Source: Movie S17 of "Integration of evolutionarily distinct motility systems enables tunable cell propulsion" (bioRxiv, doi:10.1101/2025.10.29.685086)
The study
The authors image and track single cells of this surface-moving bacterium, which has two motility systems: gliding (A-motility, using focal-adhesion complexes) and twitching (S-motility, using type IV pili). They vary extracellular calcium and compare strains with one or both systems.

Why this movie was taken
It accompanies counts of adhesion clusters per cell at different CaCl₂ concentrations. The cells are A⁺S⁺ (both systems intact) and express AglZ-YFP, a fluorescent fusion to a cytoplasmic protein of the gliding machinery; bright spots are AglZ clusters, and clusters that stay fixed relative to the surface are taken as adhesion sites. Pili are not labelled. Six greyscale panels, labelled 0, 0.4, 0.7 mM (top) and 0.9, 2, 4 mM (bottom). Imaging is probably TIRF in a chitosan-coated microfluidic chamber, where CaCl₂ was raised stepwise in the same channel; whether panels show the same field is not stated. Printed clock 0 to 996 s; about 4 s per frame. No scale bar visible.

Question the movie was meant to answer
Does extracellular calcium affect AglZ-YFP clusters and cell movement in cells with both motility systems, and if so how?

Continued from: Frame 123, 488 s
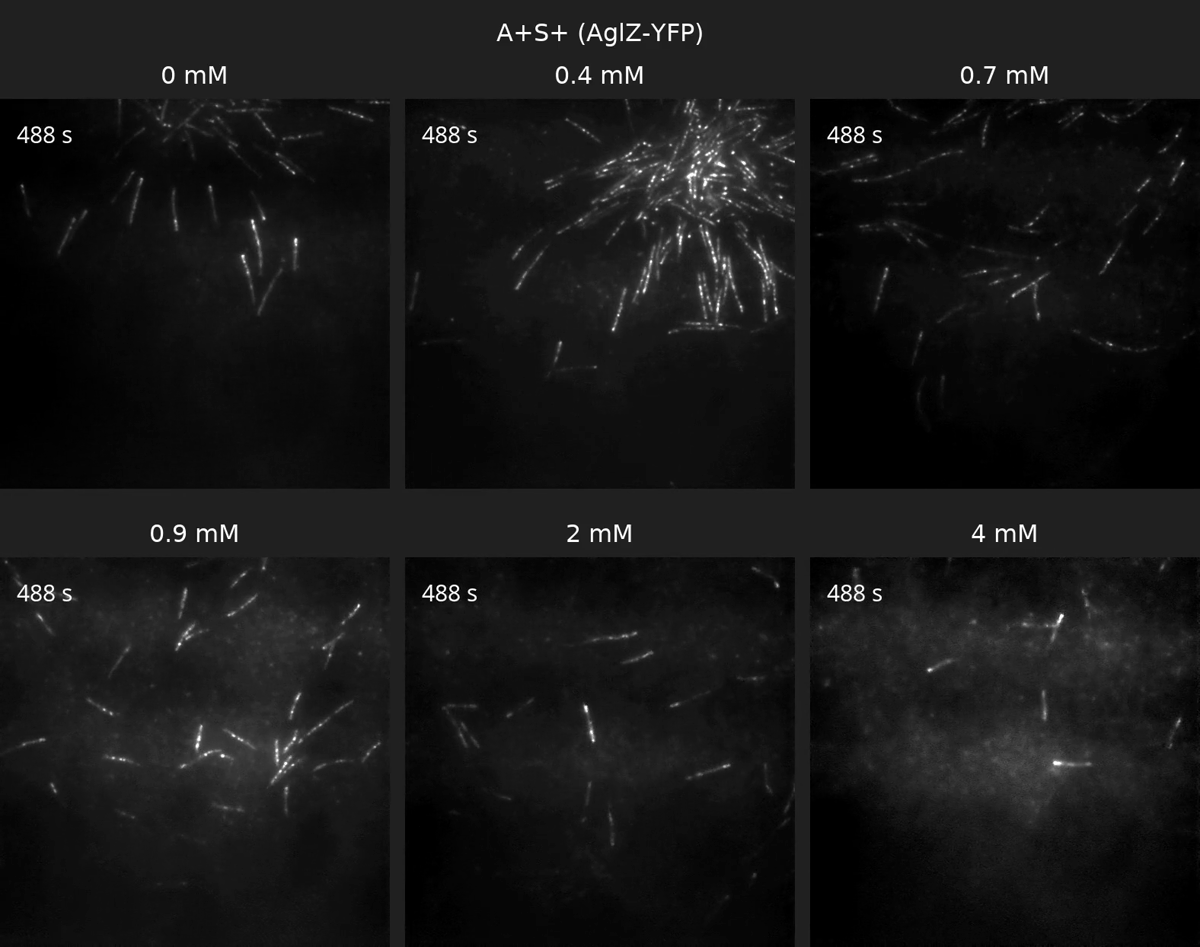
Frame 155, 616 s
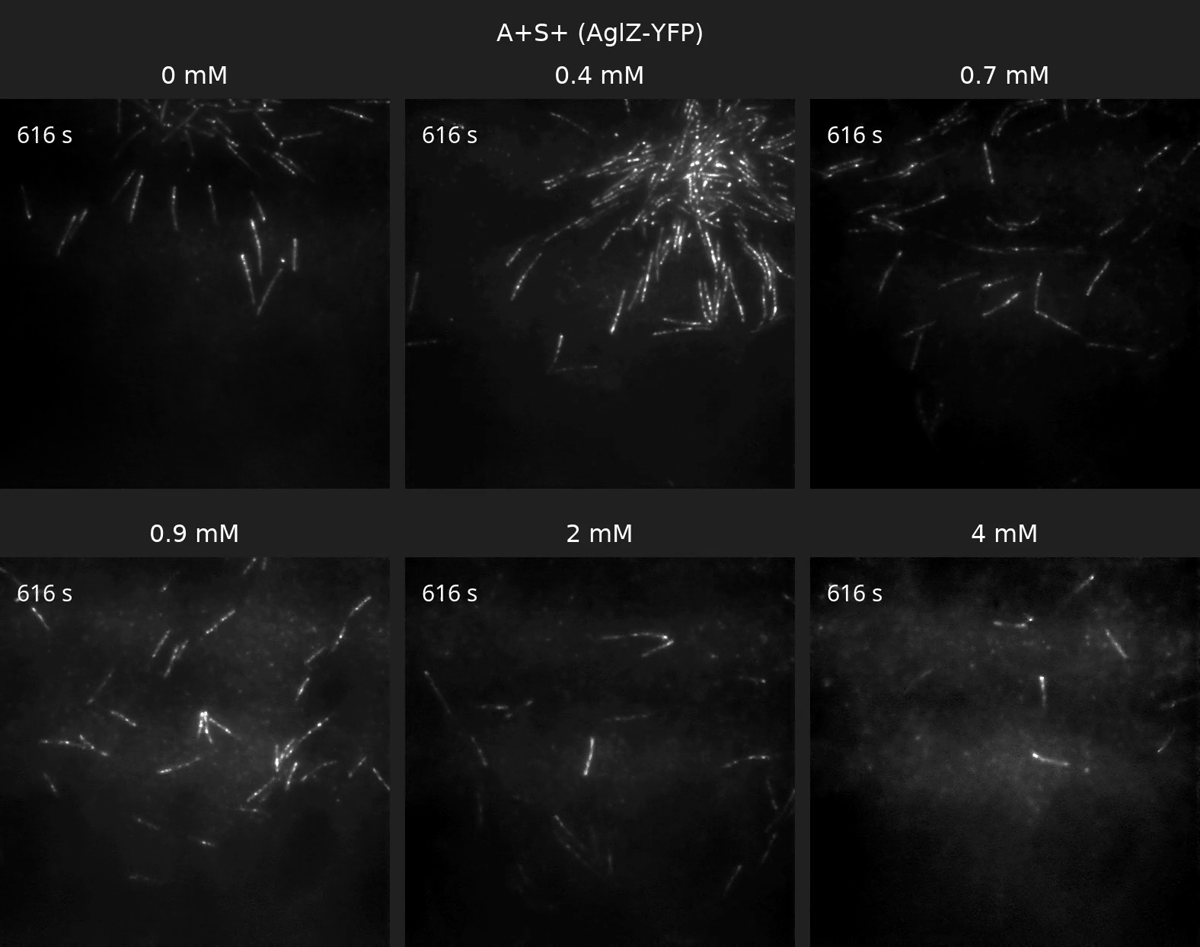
Cells at higher calcium are propelling themselves rather than drifting. At 2 mM, two parallel rods slide apart in opposite directions until they lie almost end to end, while a brighter cell advances steadily along its own axis by nearly a body length. One AglZ spot within it stays at the same place on the surface for over 100 s as the body moves past, so anchored gliding complexes probably help to drive it. Other spots ride along with it, and pilus retraction is not excluded.

At 0.9 mM, one rod slides into two neighbours so that three poles meet in a bright apex; overlapping cells add their signals, so this need not be new AglZ assembly. At 4 mM, the rod that had turned back travels over a length with AglZ in front. One rod gathers AglZ at a pole and edges that way, while another travels about half its length bright pole first, mostly in the second half of the interval.

At 0.4 mM, outer cells continue to creep outward, bend and bunch together, yet the group holds. Cells at 0 mM stay put, while in one rod the polar AglZ signal passes from one end to the other around 600 s. Slow mobility at 0.4 mM fits graded traction, although crowding may also restrain those cells.

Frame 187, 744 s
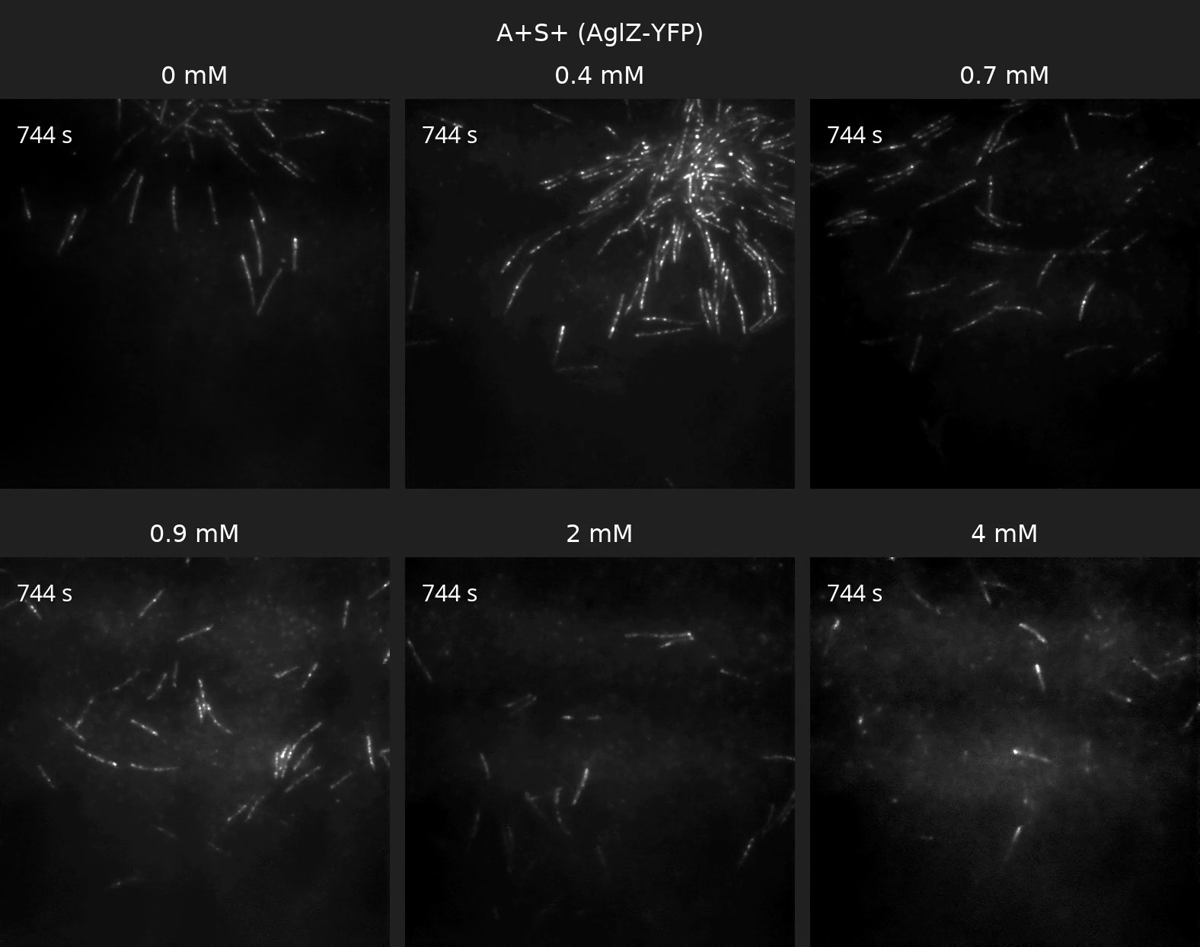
Calcium continues to separate polarized cells that travel from polarized cells that barely move. At 4 mM, one rod creeps about half a length and another about a third, each with bright AglZ in front. A third rod comes into view from a dimly lit part of the field and advances about a body length bright pole first. It brightens as it goes, as it either enters stronger light or settles on the surface. Another rod slides most of its length within about 50 s, so that its body changes sides relative to a nearly stationary bright spot. The spot starts slightly off the rod's axis, so it could be a neighbouring cell rather than an anchored cluster.

At 2 mM, the multi-spotted rod keeps advancing slowly and steadily, while two angled rods swing into near alignment. At 0.9 mM, one rod slides out past its neighbours and the bright apex disperses, supporting overlap rather than new AglZ assembly.

At 0 mM, one rod brightens at a pole yet stays put. At 0.4 mM, an outer rod creeps about half a length while some of its AglZ spots remain fixed to the surface, as expected for gliding. Traction still looks limiting, and part of it at 0.4 mM probably comes from gliding complexes.

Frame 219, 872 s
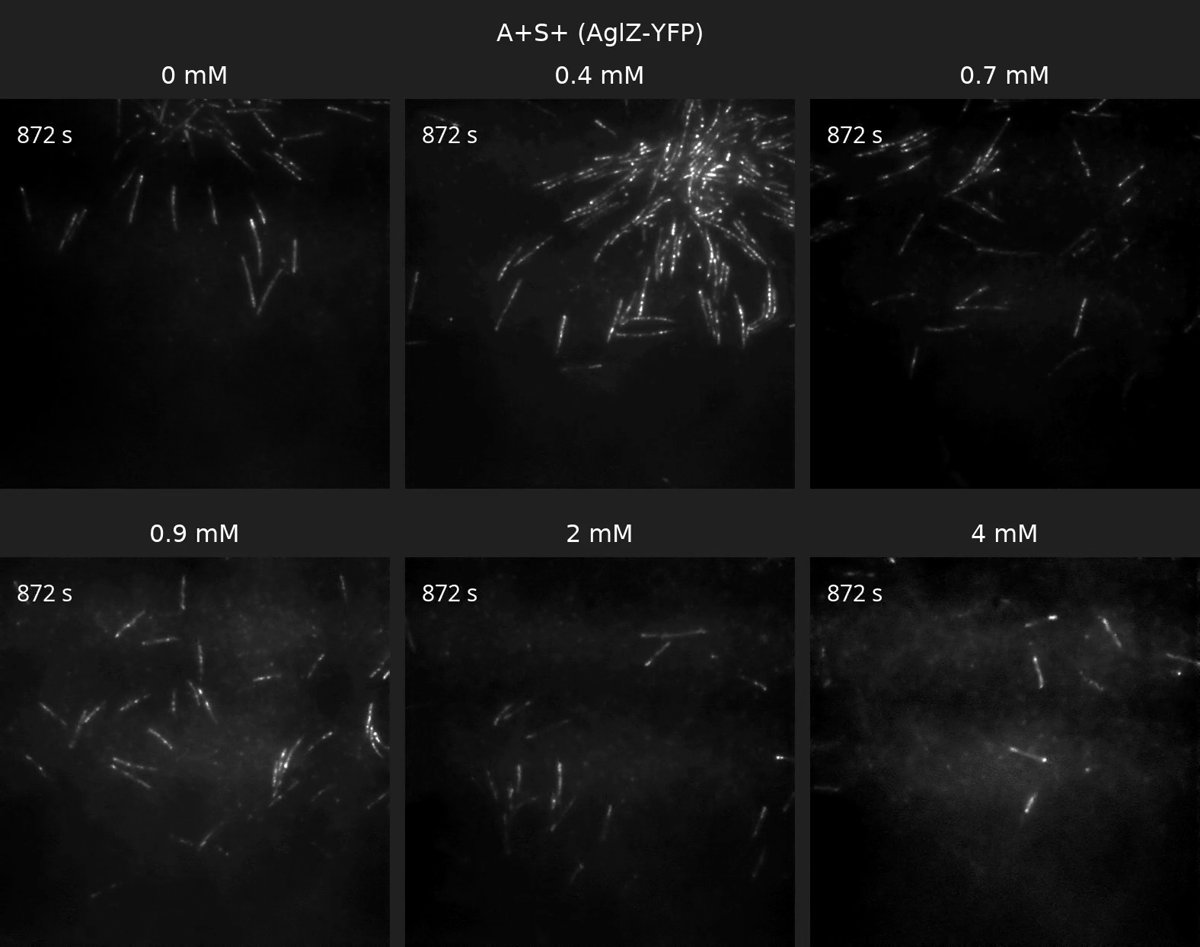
AglZ relocates as cells at 4 mM stop and turn. One rod creeps forward bright pole first, slows almost to rest, then from about 864 s dims at the old front while the opposite pole brightens. By the end of the interval the body has begun to back up only slightly, as at the start of a return run. A second rod advances, halts, and gains AglZ at its opposite pole at nearly the same time. Stalling thus comes before the switch in both, so these rods do not show that repolarization fails to drive travel. Below them, another rod advances about a body length bright pole first, mostly in the first half, then slows, and its bright spot ends up nearer the rear. It may be repolarizing, or sliding past a cluster that has stopped.

At 0 mM, polarity does run without travel. In one stationary rod the bright pole fades near 820 s and the opposite pole brightens by about 860 s; polar AglZ fades in two other rods. Opposite changes within one cell exclude uniform bleaching, though small tilts could contribute.

At 0.4 mM, two edge rods slide together by nearly half a length, past spots that stay put, as the group holds. At 0.7–2 mM, cells keep regrouping: a chain at 0.9 mM breaks up, and the aligned 2 mM pair opens.

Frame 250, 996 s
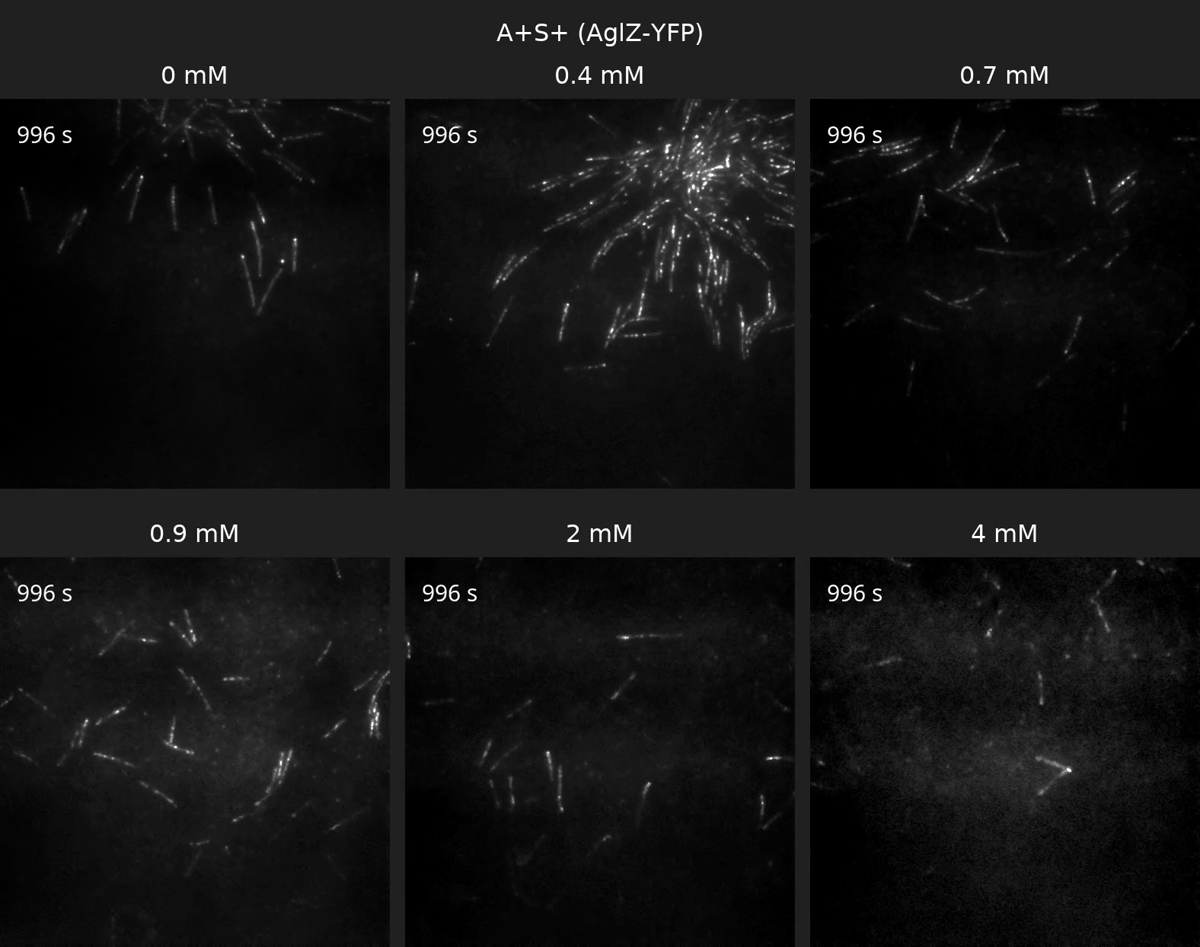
Cells with ample calcium turn polarity into travel to the end of the movie. At 4 mM, the rod whose AglZ had just switched poles backs up steadily by over half its length with the newly bright pole in front. A second rod likewise reverses and retreats about half its length. These return runs complete two reversals. The first rod's front then meets a neighbour's pole, where overlap may add to the brightness.

At 2 mM, one rod slides nearly half its length as its leading pole brightens, while its former partner moves a body length away. At 0.9 mM, side-by-side rods slide apart in opposite directions, which flow cannot explain. At 0.4 mM, mainly edge cells shift and bend. At 0 mM, two touching rods gain polar AglZ yet stay put.

AglZ clustering, and the switching of its bright pole, therefore do not need added calcium, but brisk travel does, probably through surface grip. Fixed AglZ spots in sliding cells at 0.4 to 4 mM indicate that gliding complexes engage in some of them, while polar AglZ that rides along leaves room for pili. Crowding and the order of the calcium steps could contribute. How much each engine adds needs the single-system strains.

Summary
*Myxococcus xanthus* can glide, using Agl–Glt complexes that, in other work, anchor to the surface while the cell is driven past them, or twitch by retracting polar pili. At 0 mM calcium, rods kept nearly the same positions from 0 to 996 s, with at most a slow creep of about a quarter length, although AglZ brightened, faded and changed poles. At 0.4 mM, a dense radial group of heavily beaded cells persisted while its edge cells crept outward slowly from the start, some by two body lengths by the end. From 0.7 to 4 mM, cells were shifting within the first 32 s and kept travelling, separating and regrouping. Some AglZ spots stayed fixed to the surface while the cell slid past, clearest at 0.9 mM (about 50 to 320 s) and also seen at 0.4, 2 and, early on, 4 mM. At 4 mM, bright AglZ mostly rode at the front, and three rods reversed repeatedly, near 160 and 850 s, near 300, 450 and 860 s, and near 100, 275 and 410 s. In each, AglZ shifted to the new leading pole around the turn.

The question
The movie answers this partly. Movement depends visibly on calcium: almost absent at 0 mM, slow and mainly at the group's edge at 0.4 mM, widespread from 0.7 mM and most vigorous at 2 and 4 mM. AglZ clusters occur in every panel, and cluster-rich 0.4 mM cells travel less than 4 mM cells with few spots, so more clusters do not mean more movement. A rough spot count per isolated rod fell only from about 2.4–2.7 at 0–0.4 mM to 2.0 at 4 mM, and crowding, background and detection could account for that. Fixed clusters show gliding complexes engaged in some cells, but their number per cell was not established. This movie alone does not divide the work between engines. In the companion movies, pilus-lacking cells with AglZ-YFP barely move at any calcium level, including 4 mM, whereas gliding-defective cells are still at 0 mM and travel far at 2 and 4 mM. The strong calcium effect therefore probably acts mainly through pili, while slow gliding needs little added calcium.

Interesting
1. Rods at 0 mM neither travel nor drift away. Passive attachment may therefore not need added calcium, whereas motor-coupled grip or pilus function might. Confidence is moderate. Detachment under flow with EGTA, comparing *pilA* and *cglB* mutants, would test this; washing calcium in and out would show reversibility.

2. AglZ changes poles in stationary 0 mM rods, one of them near 600 and again near 840 s, and in another rod spots leave a pole and move inward along a body that stays put (about 180 and 540 s). The polarity switch and intracellular transport may run without propulsion. Confidence is moderate, because tilting could contribute to single poles. At 4 mM, by contrast, the switch accompanies a turn. Imaging AglZ with MglA and a uniform cell marker, and comparing *frz* mutants, would test it.

3. In the 0.9 mM basal cell, spots appear one after another close behind the advancing front and then stay where they formed, and 0.4 mM edge cells creep past fixed spots. At 4 mM, moving rods mostly carry AglZ at the pole instead. Pilus pulling may shorten the time in which a cluster can settle and anchor, or faster rods may simply leave clusters behind sooner. Confidence is low. Tracking fixed and mobile clusters against cell speed, with and without pili at matched density, would separate these.

